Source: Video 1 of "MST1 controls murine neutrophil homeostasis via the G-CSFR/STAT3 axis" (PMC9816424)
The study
The authors compare wild-type mice with mice lacking the kinase MST1 and ask what MST1 does in neutrophil numbers, release from the bone marrow into the blood, and the response to the cytokine G-CSF. Part of the work is intravital multiphoton imaging of the skull bone marrow in anaesthetised mice, with the head fixed by a metal ring glued to the bone.

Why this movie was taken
It is the unstimulated condition (no G-CSF) in a Lyz2-eGFP neutrophil reporter mouse with normal Mst1. Other movies in the set show G-CSF-treated animals. Green is eGFP, marking neutrophils; red is the vessels, labelled by an intravenous QTracker 705 injection. Single panel, a projection of 12 z-slices (4 µm step in the methods). Total imaging time is 10 min; the methods give 15 s intervals for the G-CSF recordings, which fits the 38 frames here. No clock is printed. Scale bar 50 µm.

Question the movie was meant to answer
Without stimulation, what do the green cells do in the bone marrow and in relation to the vessels over the recording?

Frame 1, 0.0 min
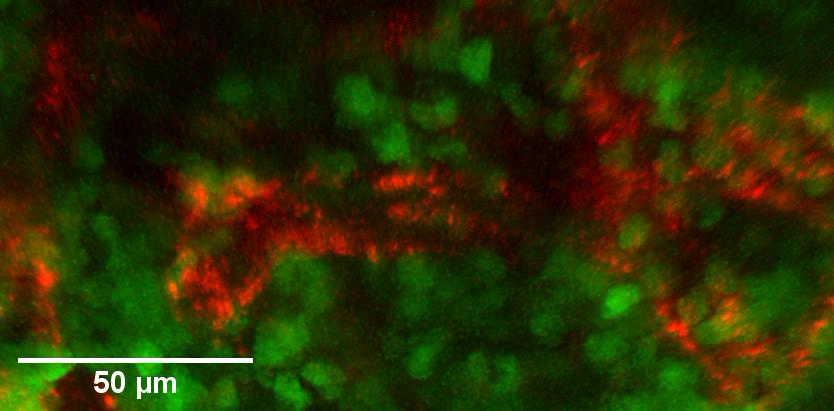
The skull marrow stores neutrophils beside the sinusoids, the thin-walled vessels through which they enter the blood. Other work shows that stromal CXCL12 acts on neutrophil CXCR4 to hold cells in the marrow, while CXCR2 ligands promote exit; G-CSF tips this balance toward release, partly by lowering CXCL12. Here MST1 is normal and no G-CSF is given, so the recording tests how much neutrophils move, and whether any cross the vessel wall, when release is left at its resting rate.

At the start, the marrow holds a large reserve outside the vessels. Rounded eGFP-positive cells, many about 8 µm across, crowd the parenchyma on both sides of a QTracker-filled channel roughly 15–20 µm wide, probably a sinusoid, which connects with a wider vascular network. The reporter varies from cell to cell: Lyz2 rises with myeloid maturation, so the brightest are probably more mature neutrophils, though depth also affects brightness and some monocytes and macrophages express Lyz2. Several cells abut the sinusoid, and few look elongated or polarised. Position alone cannot show exit: the projection spans over 40 µm of depth, so overlap with a vessel may mean a cell lies above, below or within it.

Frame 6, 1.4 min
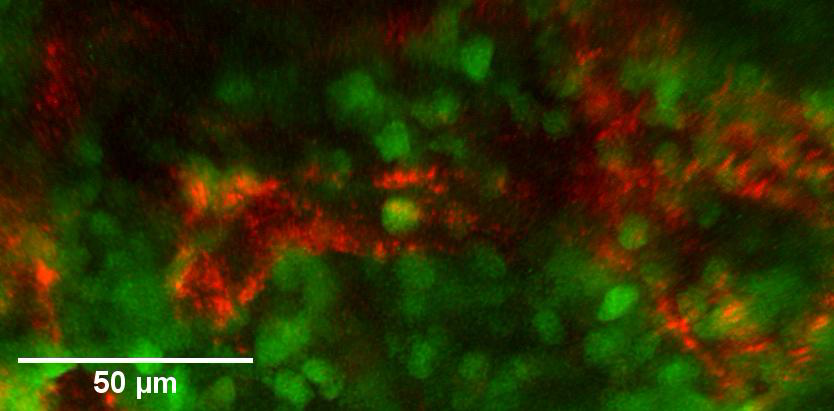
Most of the marrow reserve stays put, as expected without a release signal, but inside the sinusoid one eGFP-positive cell arrives and stops. It is first seen near the bend of the channel at 0.5 min. By 0.8 min a round cell of about 8 µm sits some 20 µm further along, and through 1.4 min it shifts by only a micron or two.

If these are the same cell, it covered that stretch at no less than about 1 µm/s. That is faster than neutrophils usually crawl through tissue and far slower than free flow, so it probably rolled, or drifted in brief steps, before arresting. Two different cells remain possible at this sampling rate.

No neighbouring parenchymal cell leaves a gap or squeezes through the wall, so this looks more like a blood-borne neutrophil lodging than a new exit. Marrow sinusoids constitutively display selectins and VCAM-1, which could capture it, though the movie does not test adhesion.

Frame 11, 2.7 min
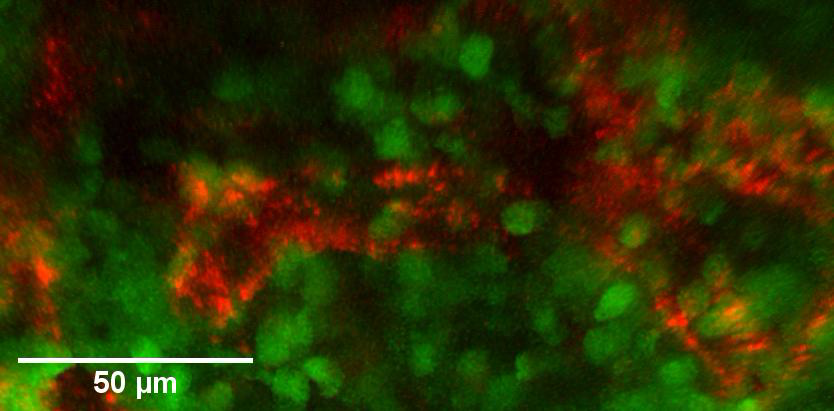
The sinusoid is carrying a slow traffic of eGFP-positive cells that pause and move on, while the parenchymal reserve beside it holds its position. The cell lodged since 0.8 min has left its site by 1.9 min. A dimmer cell then lies about 11 µm downstream, and another faint one is near the bend. By 2.2 min a bright cell again occupies the site, about 20 µm on from where the bend cell was seen, with two others more than 20 µm ahead. A dimmer neighbour abuts it at 2.4 min. By 2.7 min the bright cell has gone, the dim neighbour remains and looks drawn out toward the vacated spot, and a round cell sits about 25 µm downstream; if that is the bright cell, it averaged at least about 1.6 µm/s.

The earlier "arrest" was therefore a pause of roughly a minute. Reuse of one stopping point suggests a local adhesive patch or slow flow, probably with selectin-dependent rolling, although a narrowing could also delay cells. Sampling every 16 s leaves identities uncertain. No parenchymal cell visibly enters the vessel, so this remains intravascular passage rather than demonstrated release.

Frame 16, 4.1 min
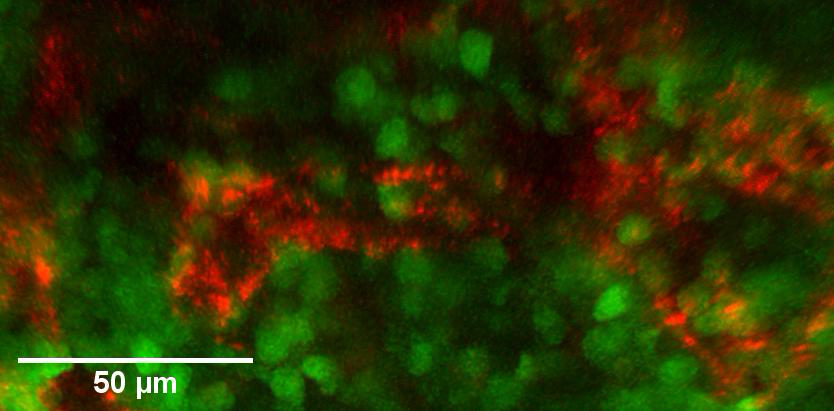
The sinusoid keeps passing eGFP-positive cells along in stop-and-go fashion, while the marrow reserve around it stays where it was. The round cell that sat downstream at 2.7 min is gone by 3.0 min, probably carried off by flow within one sampling interval. At the stopping zone the dim cell persists to 3.2 min, but a second eGFP-positive body brightens beside it from about 3.0 min, so that two cells abut at 3.2 min, about 4 µm apart across the channel; another cell has by then appeared some 18 µm upstream. By 3.5 min the dim cell's place is empty, a dim cell lies about 12 µm downstream, and one brighter cell holds the position nearer the opposite wall, where it stays through 4.1 min.

The simplest reading is that the dim cell detached and moved on at roughly 0.8 µm/s while its neighbour stayed lodged. The upstream cell may have joined or replaced that neighbour, or itself be the one now downstream, which would need about 1.7 µm/s. Repeated pauses in this short stretch strengthen the case for a local trap, but two cells holding side by side suggest a zone of slow flow or adhesive endothelium rather than one fixed spot. No parenchymal cell visibly crosses the wall.

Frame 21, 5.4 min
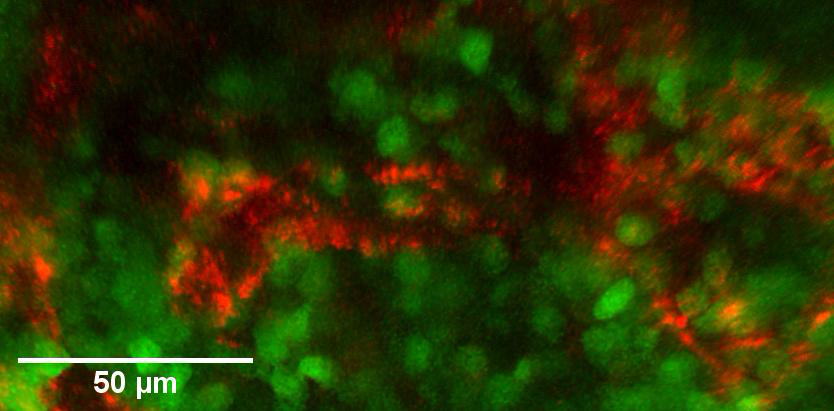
The marrow reserve is still retained, but one neutrophil in it is changing shape. A bright eGFP-positive cell a few microns from a vessel branch is only mildly oval at 4.1–4.6 min, lengthens within about half a minute, and from 4.9 min holds a form roughly 9 by 5 µm, while its centre hardly moves. So quick a step to a form that then persists suggests actin-driven polarisation, perhaps local probing or the start of crawling, though a cell turning in place could look similar. It does not enter the vessel, so this is not evidence of release.

In the sinusoid, a cell remains at the stopping zone throughout, longer than the earlier pauses if it is the one lodged since 3.5 min. From about 4.6 min it appears flatter along the channel and has edged about 2 µm downstream; flow may be stretching or dragging an adherent cell, but overlapping QTracker signal blurs its outline. A dim eGFP-positive body meanwhile passes without pausing: it is upstream of the lodged cell at 4.3 min and a similar one lies about 40 µm on at 4.6 min, at least 2 µm/s if they are the same cell. Traffic therefore continues past the lodged cell, which does not block the lumen.

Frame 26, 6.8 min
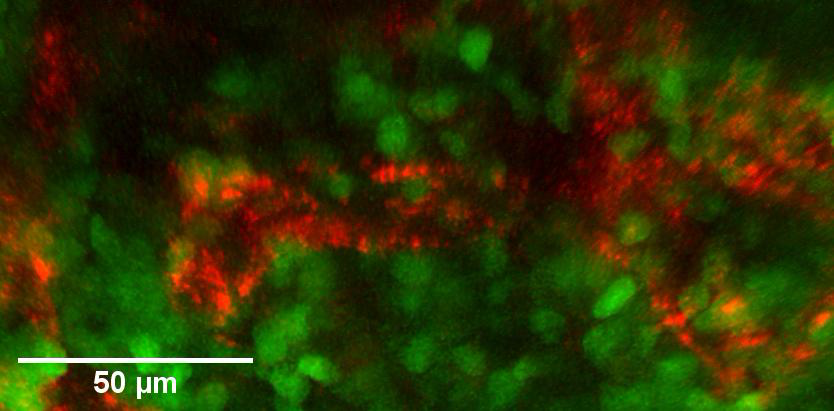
The sinusoid's lodged cell now creeps along the vessel, while faint cells still slip past it and the marrow reserve remains in place. The cell flattened in the stopping zone at 5.4 min appears rounder and dimmer from 5.9 min, and by 6.8 min its centre has moved about 4 µm, diagonally downstream and toward one wall. A few µm per minute fits an adherent neutrophil crawling on endothelium, which in other vessels depends on β2 integrins. Replacement by another cell between frames is possible, and a change in depth could explain the dimming. A faint body lies beside it at 5.7 min and a similar one about 32 µm downstream at 5.9 min, so a cell probably passed at 2 µm/s or more. A second cell upstream, at the channel's edge, shifts about 2 µm toward the lumen and then holds; the projection cannot say whether it was inside or outside the wall.

In the parenchyma, the oval neutrophil near the vessel branch stays elongated without travelling, so its polarisation has not become migration. Alongside the wider vessel, a dim rounded cell lengthens from about 5.7 min until it meets an elongated neighbour, and by 6.8 min the two read as one strip with a pointed end, probably local probing or contact rather than travel. No cell visibly crosses a vessel wall: resting neutrophils can change shape without being released.

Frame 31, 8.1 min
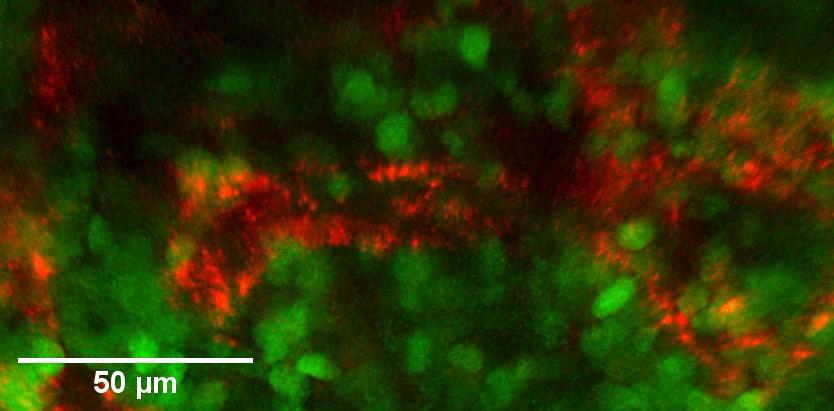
The sinusoid releases its long-lodged cell, so that adhesion was reversible, while the marrow reserve stays put. The eGFP-positive cell that had been creeping in the stopping zone at 6.8 min is gone by 7.0 min. At that moment a different-looking small round cell lies near the opposite wall, a little upstream of the vacated spot, and at 7.3 min a round cell appears about 34 µm farther on, near where one paused at 2.7 min; it is gone by 7.6 min. The downstream cell is therefore probably a passing neutrophil, moving at about 2 µm/s like the earlier passers, although it could be the detached cell, which would need only about 0.8 µm/s. Another faint body shows at about the same place at 7.8 min, after which the channel is quiet. The upstream cell at the channel's edge stays, so the lodged cell's departure was probably a local loss of adhesion rather than a flow surge clearing the vessel.

Beside the wider vessel, a dim rounded cell becomes somewhat brighter and more oval while shifting only about 1 µm, probably a shape change or small move in depth. The oval parenchymal neutrophil still does not migrate, and no cell visibly crosses a wall.

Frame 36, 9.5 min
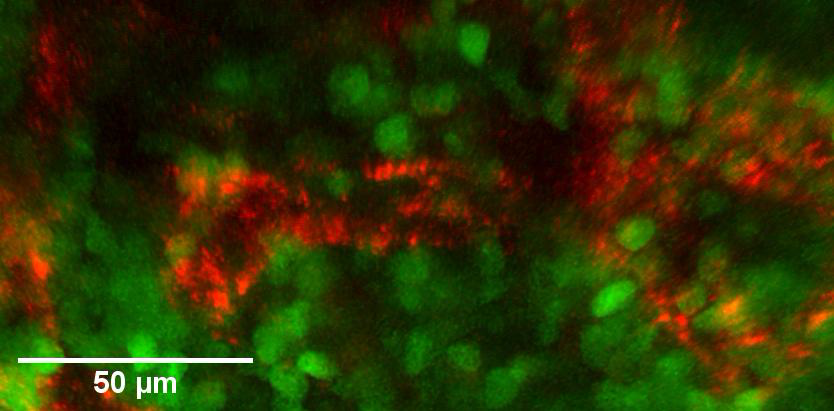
The resting marrow keeps its neutrophils, and the sinusoid is in a quiet spell. No eGFP-positive cell lodges in or clearly passes through the stopping zone after 8.1 min, so capture there is intermittent, although a fast cell could pass unseen between frames. The small cell at the channel's upstream edge stays within about a micron of its position, having settled there after its small shift before 7 min. It is either firmly adherent or just outside the wall; this projection cannot say which.

The oval neutrophil near the vessel branch keeps its shape and place, so polarisation has still not become migration. A bright cell deep in the parenchyma tapers slightly at one end without travelling, probably a modest shape change.

The brightest QTracker patches along the walls barely move, so some label is probably bound to or taken up by endothelium. The dye alone is thus weak evidence that a cell lies in the lumen; the earlier movement of cells along the channel is the better evidence. No cell visibly crosses a wall, consistent with low basal release, though one small field over ten minutes would miss rare exits.

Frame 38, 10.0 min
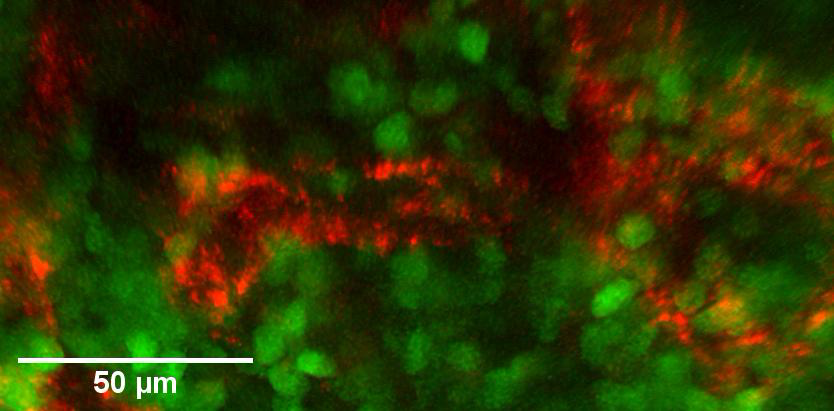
The marrow ends the recording as it began, holding its neutrophil reserve. Over the last half minute no eGFP-positive cell appears in the sinusoid's stopping zone, the small cell at the channel's edge stays put, and the oval neutrophil near the vessel branch remains polarised without migrating. The cell beside the wider vessel looks slightly rounder, a change too small to separate from a minor shift in depth.

Over ten minutes, the unstimulated system shows two behaviours: parenchymal neutrophils that at most change shape in place, and a few cells inside the sinusoid that either pause and move on or pass straight through. The first fits intact retention, probably through CXCL12–CXCR4, which the movie does not test; in other work wild-type skull-marrow neutrophils likewise mostly oscillate in place, with few in the vessels (PMC8202015). The passing cells could be recirculating neutrophils or ones released outside this field, so they do not measure local exit. No wall crossing was visible, which makes this a useful baseline for the G-CSF movies.

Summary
Bone marrow keeps a neutrophil reserve beside thin-walled sinusoids. In other work, CXCL12–CXCR4 retains these cells and CXCR2 ligands favour exit. From 0 to 10 min without G-CSF, the reserve stays essentially in place. Much of its small displacement, about 2.5 µm in all, is shared with the vessels, so it reflects tissue drift rather than migration. A few parenchymal cells change shape, notably one near a vessel branch that is mildly oval at first, lengthens between about 4.3 and 4.9 min, and remains oval at 10.0 min without travelling.

Inside the apparent sinusoid, eGFP-positive cells come and go in one direction, from the bend toward the wider vessel. A cell pauses from 0.8 to about 1.6 min and is gone by 1.9 min. Others lodge from 2.2 min, two side by side at 3.2 min. One holds from about 3.5 min, creeps roughly 5 µm downstream, and is gone by 7.0 min. Dimmer cells pass it at about 4.3–4.6 and 5.7–5.9 min, and another passes at 7.0–7.3 min, at 2 µm/s or more if identities are right. The stopping zone then stays empty to the end. Reversible adhesion or slow flow probably explains the pauses. I saw no wall crossing.

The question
Without stimulation, most green cells remain in the parenchyma, with at most local shape change, while a few pause and move on, or pass straight through, in the apparent vessel lumen. The movie answers this partly. Retention is clear when 0.0 and 10.0 min are compared: the eGFP pattern keeps a local similarity of about 0.80, as steady as the vessel label, whereas over the same ten minutes it falls to 0.5–0.6 in the two G-CSF movies while their vessels stay near 0.8. These are single fields, so the contrast is suggestive only. Intermittent vascular occupancy shows at 2.7 and 5.4 min, against the empty stopping zone at 8.1 and 10.0 min. In other work, wild-type skull-marrow neutrophils also mostly oscillate in place with few in the vessels (PMC8202015). Exit is not settled: the depth projection hides cell–wall relations, 16 s sampling misses fast events, and one small field cannot give a release rate. The passing cells may have come from the blood. MST1's role cannot be read from this movie.

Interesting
1. Cells repeatedly pause in one short stretch of sinusoid (0.8–7.0 min), while others pass it. This could mean locally adhesive endothelium, slow flow or a narrowing; the site lies at the upstream end of a mid-channel band of label, so a division of the lumen is also possible. I am moderately confident of the repeated pauses, less so of cell identity or cause. Faster imaging with a flow tracer, then selectin, VCAM-1 or integrin blockade, would separate these.

2. A neutrophil near a vessel stays elongated without migrating (4.9–10.0 min). It may be polarised but held by retention signals. Its length-to-width ratio, about 1.3–1.6 before 4.6 min, rises to about 1.9, peaks above 2 near 7 min and eases again, so shape fluctuates, and cell rotation is possible; confidence is low to moderate. Three-dimensional tracking with an actin reporter, before and after CXCR4 blockade, would test this.

3. Bright QTracker patches persist along the walls throughout. Sinusoidal endothelium, a strong scavenger in liver, may bind or internalise the particles in marrow too; perivascular macrophages are an alternative. I am moderately confident that some label is not freely flowing. Co-staining for endothelial and macrophage markers, with high-resolution imaging, would locate it.

